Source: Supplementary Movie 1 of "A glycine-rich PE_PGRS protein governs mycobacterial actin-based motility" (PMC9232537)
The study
Mycobacterium marinum is a bacterial pathogen that uses the actin of the cells it infects. The authors study MirA, a secreted M. marinum protein of the PE_PGRS family, and ask what it does to host actin, both during infection and when made by host cells alone.

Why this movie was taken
To watch actin live in cells making MirA without bacteria. U2OS human cells stably express F-tractin-mCherry, a marker of F-actin (shown in grey, brighter where there is more F-actin), and were transfected with a mirA plasmid. The movie description says full-length mirA; a figure legend for a crop of this movie says a version lacking the PE domain, so the exact version is unsure. No other structure is labelled. Single plane, one image every 5 s for 10 min; clock in min:sec. The same sequence plays three times; the coloured lines in the third pass are object tracks added by the authors. Stated scale bar 3 µm.

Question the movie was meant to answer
How is F-actin arranged in a cell expressing MirA, and how, if at all, do actin structures change or move over time?

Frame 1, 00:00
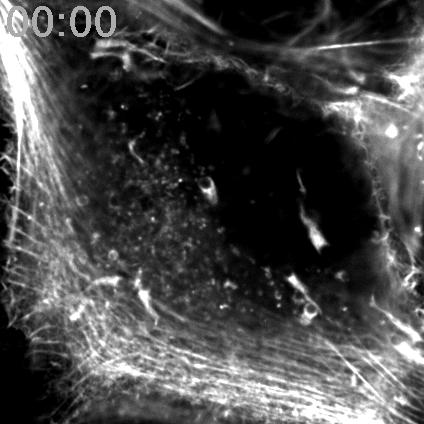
Human U2OS cells are flat and adherent, and they normally keep most of their F-actin at the edge and in stress fibres, bundles that myosin II contracts against adhesions. Here that framework looks intact: F-tractin marks dense parallel bundles along the cell's margins and fine spikes or retraction fibres at its free edge. The large dark area is probably the nucleus, which the marker largely spares, beside cytoplasm dotted with small actin puncta.

What stands out is a second set of actin structures within the cell body. Several short, dense bundles are bright and blunt at one end and thin out at the other, and two actin-rimmed rings with dark centres carry extra actin on one side. In another MirA-expressing cell of this study, stained lipid droplets fill the centres of such rings and sit at the heads of such tails, so droplets are the likely cargo here. In other work, *M. marinum* recruits host WASP-family proteins to activate Arp2/3, and the branched network pushes the bacterium forward while older actin disassembles behind it. These shapes would fit such comet tails, built here without bacteria. Bundles overlapping the presumed nucleus may lie above or below it.

The experiment asks whether MirA alone can engage this machinery. One frame cannot show movement, MirA's location or what the rings enclose, and there is no MirA-free cell for comparison.

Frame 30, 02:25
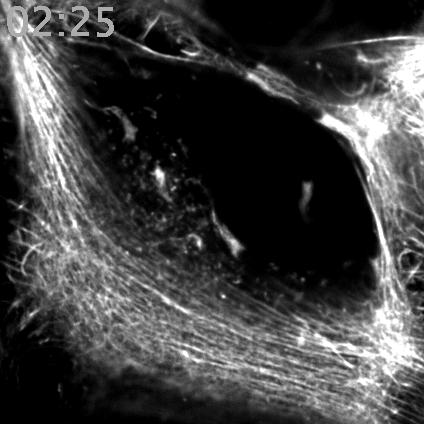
Polymerising actin is now driving structures through the cytoplasm, which supports the comet reading. One comet leaves the presumed nuclear region blunt end first, reaches the cell margin within about a minute, then turns and runs along the cortical bundle. Its curved tail marks the recent path and soon fades, so filaments must assemble near the head while older ones disassemble behind. A different comet leaves the dense actin near the lower right margin, crosses the first one's trail and turns inward over or under the presumed nucleus.

The ring beside the presumed nucleus and a second one near the lower stress fibres become even shells and stay nearly still for about 50 s. Both then brighten on one side; the first gives way to a comet that moves off, and the second creeps away. This could be symmetry breaking, in which an actin shell opens on one side and the remaining network pushes its cargo, as on beads coated with an Arp2/3 activator (PMC2738636). A moving comet seen end-on would not easily stay a still, even ring for so long.

The margin bundles persist but sharpen and the cytoplasmic haze thins, from contraction or a focus shift. The propelled cargo, probably lipid droplets, remains unlabelled, as does the nucleator, probably Arp2/3.

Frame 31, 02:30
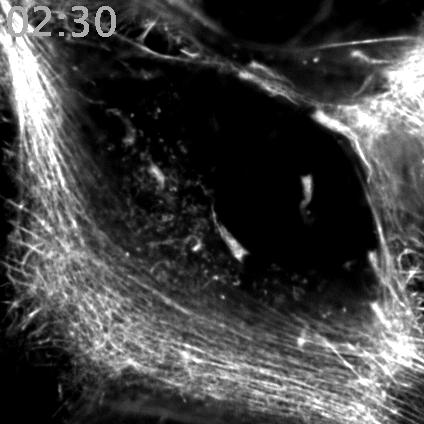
Several comets keep extending by adding actin at their heads. The large comet skirting the presumed nucleus advances by only a fraction of its length, while its thin tail stays nearly in place and keeps its curve. That is what growth behind a moving cargo against a largely stationary network would look like, rather than a bundle being dragged. Its blunt end is notched, as if actin cups a rounded, unlabelled object, probably a lipid droplet.

Neighbouring comets go different ways: one over the presumed nucleus, one through the cytoplasm and another along the upper cortical bundle. This argues against a shared flow or myosin contraction carrying them. A small comet hooks through a tight arc, probably because actin pushes unevenly on its cargo. A curled comet can thus pass for a ring, although the two earlier shells stayed even and still for too long to be explained this way.

The signal changes across the whole cell in this one step, so the changes in the margin bundles and the dimming of one cytoplasmic comet probably reflect a focus shift.

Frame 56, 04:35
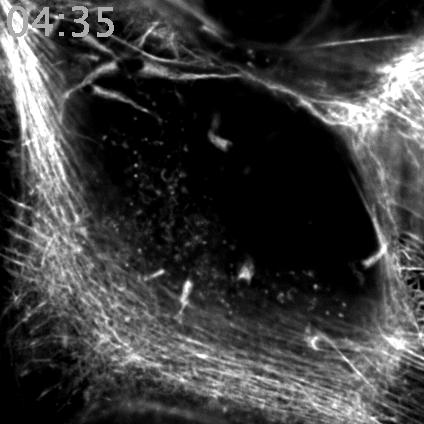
Actin polymerisation keeps these comets moving for minutes, and their cargo now shows in negative: round, actin-free objects sit at the blunt heads near the upper margin. These are probably lipid droplets, which are equally round and actin-free at the heads of tails in another MirA-expressing cell of this study where they were stained; here they are unlabelled. The comet over the presumed nucleus turns through more than half a circle while its tail stays roughly constant in length, so assembly at the head and loss behind appear near balance.

The cell margin steers comets without stopping them. One reaches the left stress fibres, bends sharply and follows the edge; another hooks back at the right margin and turns inward. The dense cortex probably acts as a wall that deflects the cargo.

The large comet beside the presumed nucleus instead stalls. Its tail thins and disappears, leaving a small ring for about a minute before a broad new tail forms there. This favours a real actin shell over a looping comet here, and suggests that nucleation persists while propulsion pauses, although tilting out of the plane could contribute.

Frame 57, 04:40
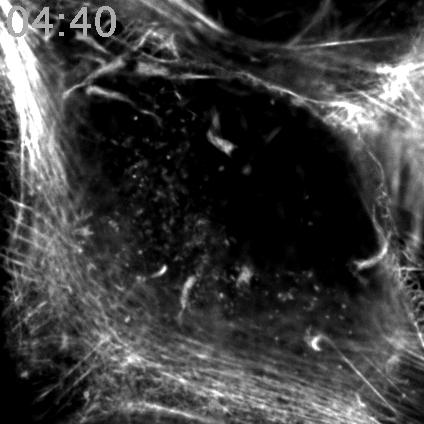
Actin assembly keeps pushing these comets forward. At the right margin, the comet that turned inward extends its notched head further into the dark region, while its bend stays at the cortex where the cargo turned. The tail therefore keeps a record of the path, as expected if new filaments are added only behind the cargo. Its sharp elbow looks rounder and its older part along the cortex frays and fades, but the whole image changes in this one step, so a focus shift explains that at least as well as relaxation or disassembly.

The comet over the presumed nucleus also advances slightly with its rear bend in place. Near the lower margin, an open hook thickens into a crescent apparently continuous with a long, thin fibre, which could be its tail or a stress fibre it crosses.

Margin bundles and puncta change cell-wide for the same reason. The actin-free objects near the upper margin are now obscured, making their identification as cargo less secure in this cell.

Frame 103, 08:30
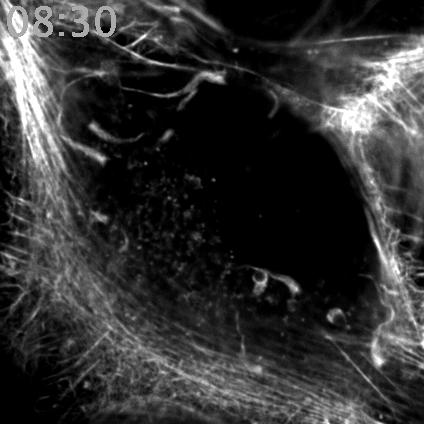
Actin assembly sustains propulsion long enough for comets to cross the cell body. The comet over the presumed nucleus straightens, crosses to the right margin in roughly two and a half minutes at a fairly steady pace, then turns and follows the edge downward. Such steadiness suggests that nucleation and filament supply stay constant along the way.

Where the upper margin meets the left stress fibres, one comet runs down beside the fibres and makes a U-turn back inward. At least two later comets also bend inward there, the latest leaving a thin tail that still traces the margin. This repeated turning strengthens the idea that dense actin, or the cell boundary, deflects the cargo.

Below the presumed nucleus, the large cargo moves on a few of its own diameters and stalls again as an even ring for about a minute. When another comet reaches it at about 06:30, its shell fills in on one side and it moves again. A third comet joins them, their actin tangles for about half a minute, and all three leave separately. Contact may have broken the shell, although chance timing is possible. The cargo, probably a lipid droplet, ends with actin on one side of a dark centre. The long thin fibre near the lower margin stays straight while the nearby crescent gives way to a ring beyond its end, so it was probably a stress fibre, not a tail.

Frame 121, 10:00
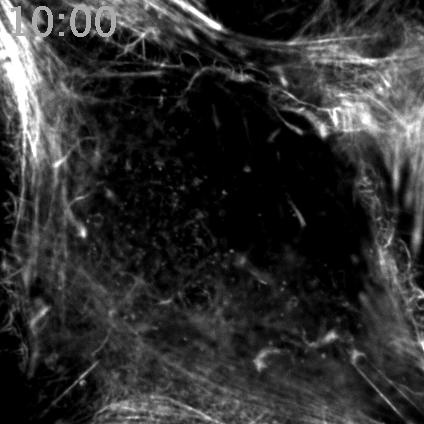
Comets driven by actin assembly stay active to the end of the movie, and the cell boundary still guides them. A thick comet runs along the upper margin and passes the inner edge of the dense actin hub without stopping, while a second follows part of its path. A small comet instead peels off this margin and steadily crosses the presumed nucleus, so contact with the cortex does not trap it. At the left stress fibres, one comet arrives obliquely and then bends sharply along them, leaving an elbowed tail; another soon reaches the same region.

Near the lower cell body, a comet makes a U-turn, probably from uneven pushing. The ring with one-sided actin fills into a compact patch, then elongates with little net movement. That could be symmetry breaking or tilting out of plane, and its late fading coincides with a change across the whole image.

In the last 30 s, stress fibres and margins change cell-wide, most likely a focus shift rather than disassembly. Comets form here without bacteria, consistent with MirA engaging host actin assembly, but this movie alone lacks the MirA-free control that causation needs.

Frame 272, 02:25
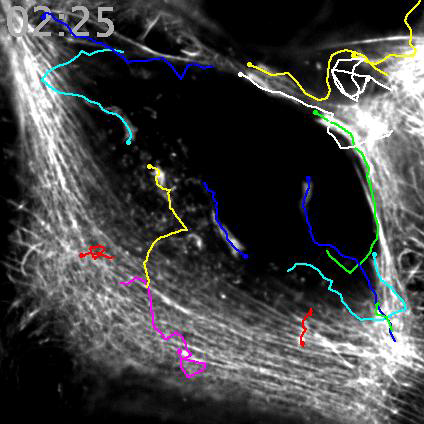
The sequence has restarted, so the return of dense stress fibres is a replay, not recovery. The authors' tracks show that actin assembly gives each comet its own direction: the head over the presumed nucleus and the one skirting its edge travel in nearly opposite directions, while several run along the upper and right margins. This argues further against a shared flow.

One comet turns at the right margin and follows it for several tail lengths within at most 145 s. If its tail length stays steady, actin persists there for about half a minute or less before disassembling. At the left stress fibres, another path reverses sharply back inward, supporting deflection by dense cortex. A third comet leaves the lower right actin hub and crosses the presumed nucleus, so dense actin need not trap its cargo.

Other tracks stay short or tangled within dense actin, perhaps where crowding hinders propulsion or pushing stays weakly polarised, though tracking error there could mimic this. Two tracks barely move for their first minute and then lengthen: these are the two cargos that sat in even actin shells. The cargo and nucleator remain unlabelled.

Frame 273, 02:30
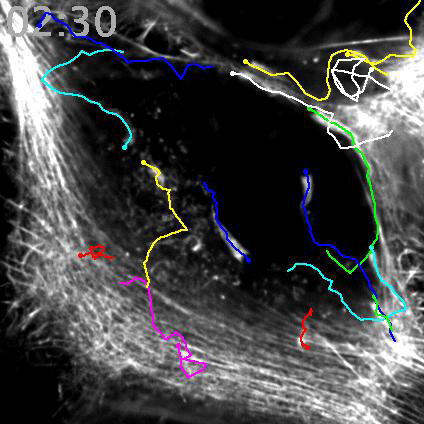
Actin assembly moves comets at similar rates wherever they are. In these 5 s, heads along the upper and right margins, over the presumed nucleus and in the cytoplasm mostly advance by comparable steps in different directions. That fits each cargo carrying its own nucleation site and drawing on a shared actin pool, though a single step is noisy.

Tail length does not simply follow speed. The large comet skirting the presumed nucleus has lately moved no faster than the thinner one to its right, and rather slower on average, yet its tail is longer and thicker. Its dense tail still reaches a point the head passed about a minute ago, against about half a minute for the thinner comet, so its actin probably persists longer, perhaps because a denser network takes longer to fade. Part of the thinner tail may lie out of the plane.

The untracked cytoplasmic hook closes toward a ring as its thick end continues round the same arc, favouring a tightly curling comet here, although an uneven shell remains possible. One comet in the lower stress fibres also begins to hook. The brighter left stress fibres probably reflect focus.

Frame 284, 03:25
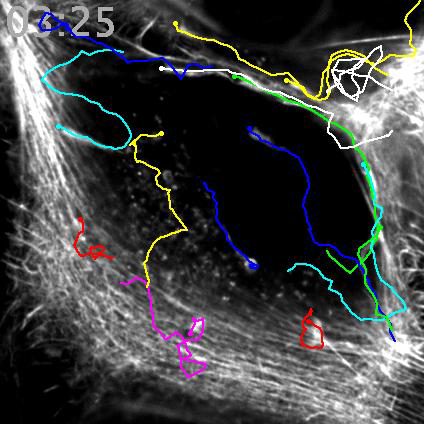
Actin assembly keeps most comets moving at similar rates for nearly a minute, whether along the margins or over the presumed nucleus. This strengthens the case for separate nucleation sites using a shared actin pool. Along the upper margin one comet follows another, and beyond it a second comet repeats its predecessor's sharp bend, so a fixed boundary probably guides them.

Boundaries do not explain every turn. A comet coming from the left stress fibres completes its U-turn in open cytoplasm and heads back to them, so uneven pushing or unseen membranes must also steer.

The large comet beside the presumed nucleus stops at about 02:55, actin closes round its cargo as a ring, and its broad tail thins to a strand over about 30 s. Disassembly evidently continues when elongation stops, while actin persists at the cargo. A shell pushing on all sides at once would explain the halt.

Near the lower stress fibres, two tracks curl into loops and a tangled one at left breaks away. Their short displacement therefore partly reflects circling or temporary confinement, not failed propulsion.

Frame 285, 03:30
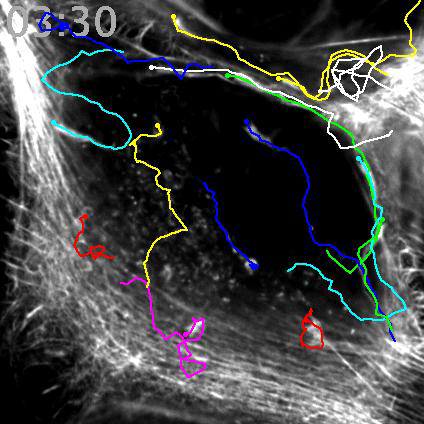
Actin assembly continues to drive most comets, while the large one beside the presumed nucleus remains stalled. Heads along the upper and right margins and over the presumed nucleus each advance a small step, but this cargo barely moves and keeps its compact actin cap. The pause therefore looks local rather than a cell-wide shortage of actin. Possible causes are an obstacle, a shell pushing evenly on all sides, or motion out of the plane.

Steering also continues: the leading comet beyond the upper margin swings away from its earlier course, and the one over the presumed nucleus bends while its tail still traces the recent path. Near the lower stress fibres, the looping comet moves back toward its own track with dense actin trailing behind, which supports tight circling by active propulsion.

Stress fibres, an actin node and small rings sharpen together at the left and right margins, so focus probably shifted. Any such rings that are real shells may be actin-coated lipid droplets coming into view, not newly formed ones.

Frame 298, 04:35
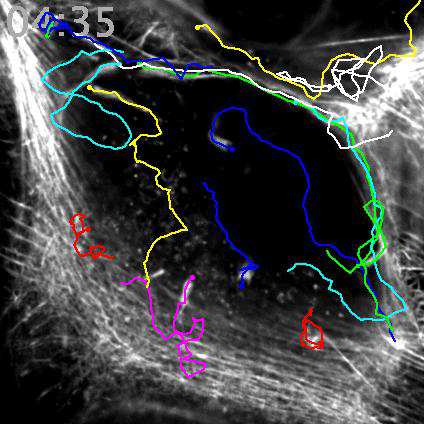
Actin assembly now relaunches several slow or confined cargos, each at its own time, so propulsion appears to be switched locally. The small comet between the left stress fibres and the presumed nucleus starts as a compact patch. As its head roughly doubles its speed over about 30 s, its tail lengthens, then both level off. Faster elongation with unchanged disassembly would leave just such a longer tail.

The stalled comet beside the presumed nucleus restarts late, with a broad new tail, about 60° away from its former course. Before it moves, its ring of actin is already thicker on the side away from the new direction. This favours a shell that broke open at a new site, although an obstacle could have deflected it. In other work, beads coated with an Arp2/3 activator move in pulses when stiff new shells keep forming and breaking (PMC2738636). Near the lower stress fibres, one looping comet escapes inward with a long, fairly straight tail, while another retraces its small circle.

Over the presumed nucleus, a comet makes a U-turn with no visible actin barrier, strengthening the case for uneven pushing. At the left stress fibres, another bends sharply, then crosses to the upper margin.

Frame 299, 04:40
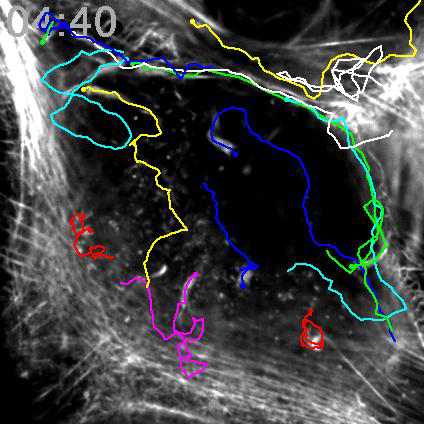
Actin assembly keeps most cargos moving, but the relaunch beside the presumed nucleus is slow: its head barely shifts in these 5 s despite the broad tail behind it, and since restarting it has covered about half the distance that other comets cover. Meanwhile, comets over the presumed nucleus, near the left stress fibres, beyond the upper margin and leaving the lower stress fibres mostly advance by clear steps. A broad tail is therefore not enough for full speed. Its push may still be poorly directed or resisted locally, or the cargo may be moving partly out of the plane.

At the right margin, one comet drives inward while its curved tail still lies along the cortex. Its track crosses its own loops, so the cargo has circled locally before this turn, and contact with the cortex again fails to hold it. Near the lower stress fibres, the ring keeps its dark centre and one-sided actin with little net movement.

The lower right hub fades as cytoplasmic puncta and other fibres sharpen, so focus, not rapid disassembly, is the likelier cause.

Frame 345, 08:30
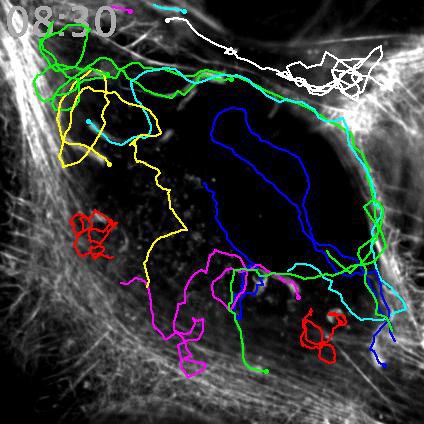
Actin assembly keeps these comets running long enough for cargos to revisit their own routes. Beside the left stress fibres, one comet circles back in about two and a half minutes, then turns inward almost where another did roughly 75 s earlier. The cell boundary and fixed structures probably shape such routes, but not their direction: along the upper margin, one comet leaves the corner and runs back against the incoming traffic. That argues against one-way transport along polarised margin filaments.

The large cargo below the presumed nucleus alternates between moving and stalling. It drives on slowly, about three and a half of its own diameters from its first stall, then stops at about 05:30 as an even ring for about a minute. It restarts, nearly reversing, as one comet from the lower stress fibres and then another from the right margin run into the same spot. Their actin mingles, yet each track leaves its own way, so the cargos did not stick together. A collision could have broken the even shell, although a spontaneous break at that moment is possible and the three may lie at different depths. The cargo ends near its first stall with actin again curled round it. The right-margin comet then bends along the lower stress fibres, another sign that dense bundles deflect cargo.

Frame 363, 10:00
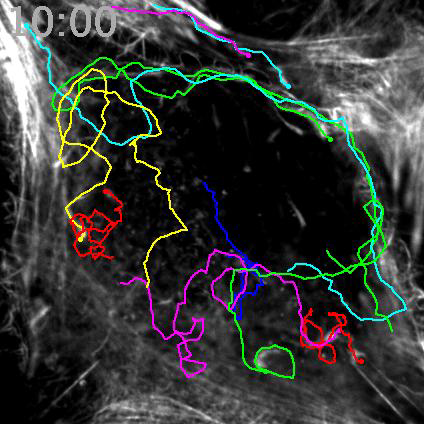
Actin assembly drives the comets at nearly one pace to the end, on and off the margin. The tracked comet on the upper margin and the small untracked one crossing the presumed nucleus cover similar distances every 15 s, consistent with separate nucleation sites sharing one actin pool. The margin comet's track passes the dense hub's inner edge without slowing.

Near the lower stress fibres, the apparent U-turn closes into a full circle within about 75 s, its curved tail lining the loop. Persistently lopsided pushing would do this. Both circling comets escape, the left one creeping and the right one trailing toward the lower stress fibres, so their confinement was reversible. Another comet then curls through the site the right one left, hinting at a local obstacle.

At the left stress fibres, one comet bends back inward and another turns to run along them. Late cell-wide changes again suggest refocusing, and MirA's role still needs a control.

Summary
In this U2OS cell, actin polymerisation drives comets through a fairly stable frame of stress fibres and cortical bundles. Comets and actin-rimmed rings are present at 00:00. By 02:25 two rings have held as even shells for about 50 s and then broken, and comets move in different directions, each leaving a curved tail that marks its path and then fades. This implies assembly behind the head and disassembly further back, rather than a shared flow. The cargo is probably lipid droplets, which sit in the same rings and tail heads where the study stained them; nucleation is probably by Arp2/3. Both are unlabelled here.

Between 02:30 and 04:40 comets turn at dense actin and sometimes in open cytoplasm. One cargo stalls beside the presumed nucleus by 03:25, and gains a broad tail by 04:35. By 08:30 it has moved on slowly, stalled again as a ring, and restarted as two other comets ran into the same spot. Others keep moving at similar rates to 10:00, some circling and then escaping. Several cell-wide jumps, as at 02:30, 03:30, 04:40 and in the last 30 s, probably reflect focus; the second and third passes replay the same cell.

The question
The movie answers the descriptive question clearly: F-actin forms stress fibres, cortical bundles, rings and comets, and the comets move, turn, stall and restart without bacteria. The shapes show at 00:00; the inward turn at the right margin shows at 04:35–04:40. Tracks at 02:25, 04:35 and 10:00 show independent, long-lasting movement.

It answers only partly what MirA does. This movie has no MirA-free cell, and MirA, nucleator and cargo are unlabelled. The study's bead movies help: in extract, many MirA-coated beads travel while BSA-coated beads stay put, so MirA on a surface is enough there. It also cannot settle the PE domain's role, because the construct is uncertain. A single plane leaves some rings ambiguous, though the still, even ones are best read as actin shells.

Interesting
1. Comets repeatedly share curved routes along the upper and right margins, sometimes in opposite directions (04:35, 08:30, 10:00). A boundary probably deflects cargo without setting its direction. I am fairly sure of guidance, but not whether cortex or nuclear envelope provides it. Label both in 3D, and change cell shape with micropatterns.

2. The cargo beside the presumed nucleus switches between comet and even ring (02:25–08:30). It first restarts about 60° off its old course, and later as another comet arrives. Repeated breaking of new shells, which makes coated beads move in pulses (PMC2738636), would explain this, and contact may trigger a break. Confidence is moderate, since obstacles, movement out of plane or coincidence could mimic it. Fast volumetric imaging with droplet, MirA and Arp2/3 markers would test it.

3. A comet that is no faster can still have a longer tail (02:30, third pass: actin lasting about a minute against half a minute). Speed may depend on a shared actin pool, while network density or disassembly sets tail lifetime. This is tentative because brightness and focus affect apparent length. Photoactivated actin would measure filament lifetime, and cofilin depletion should lengthen tails.

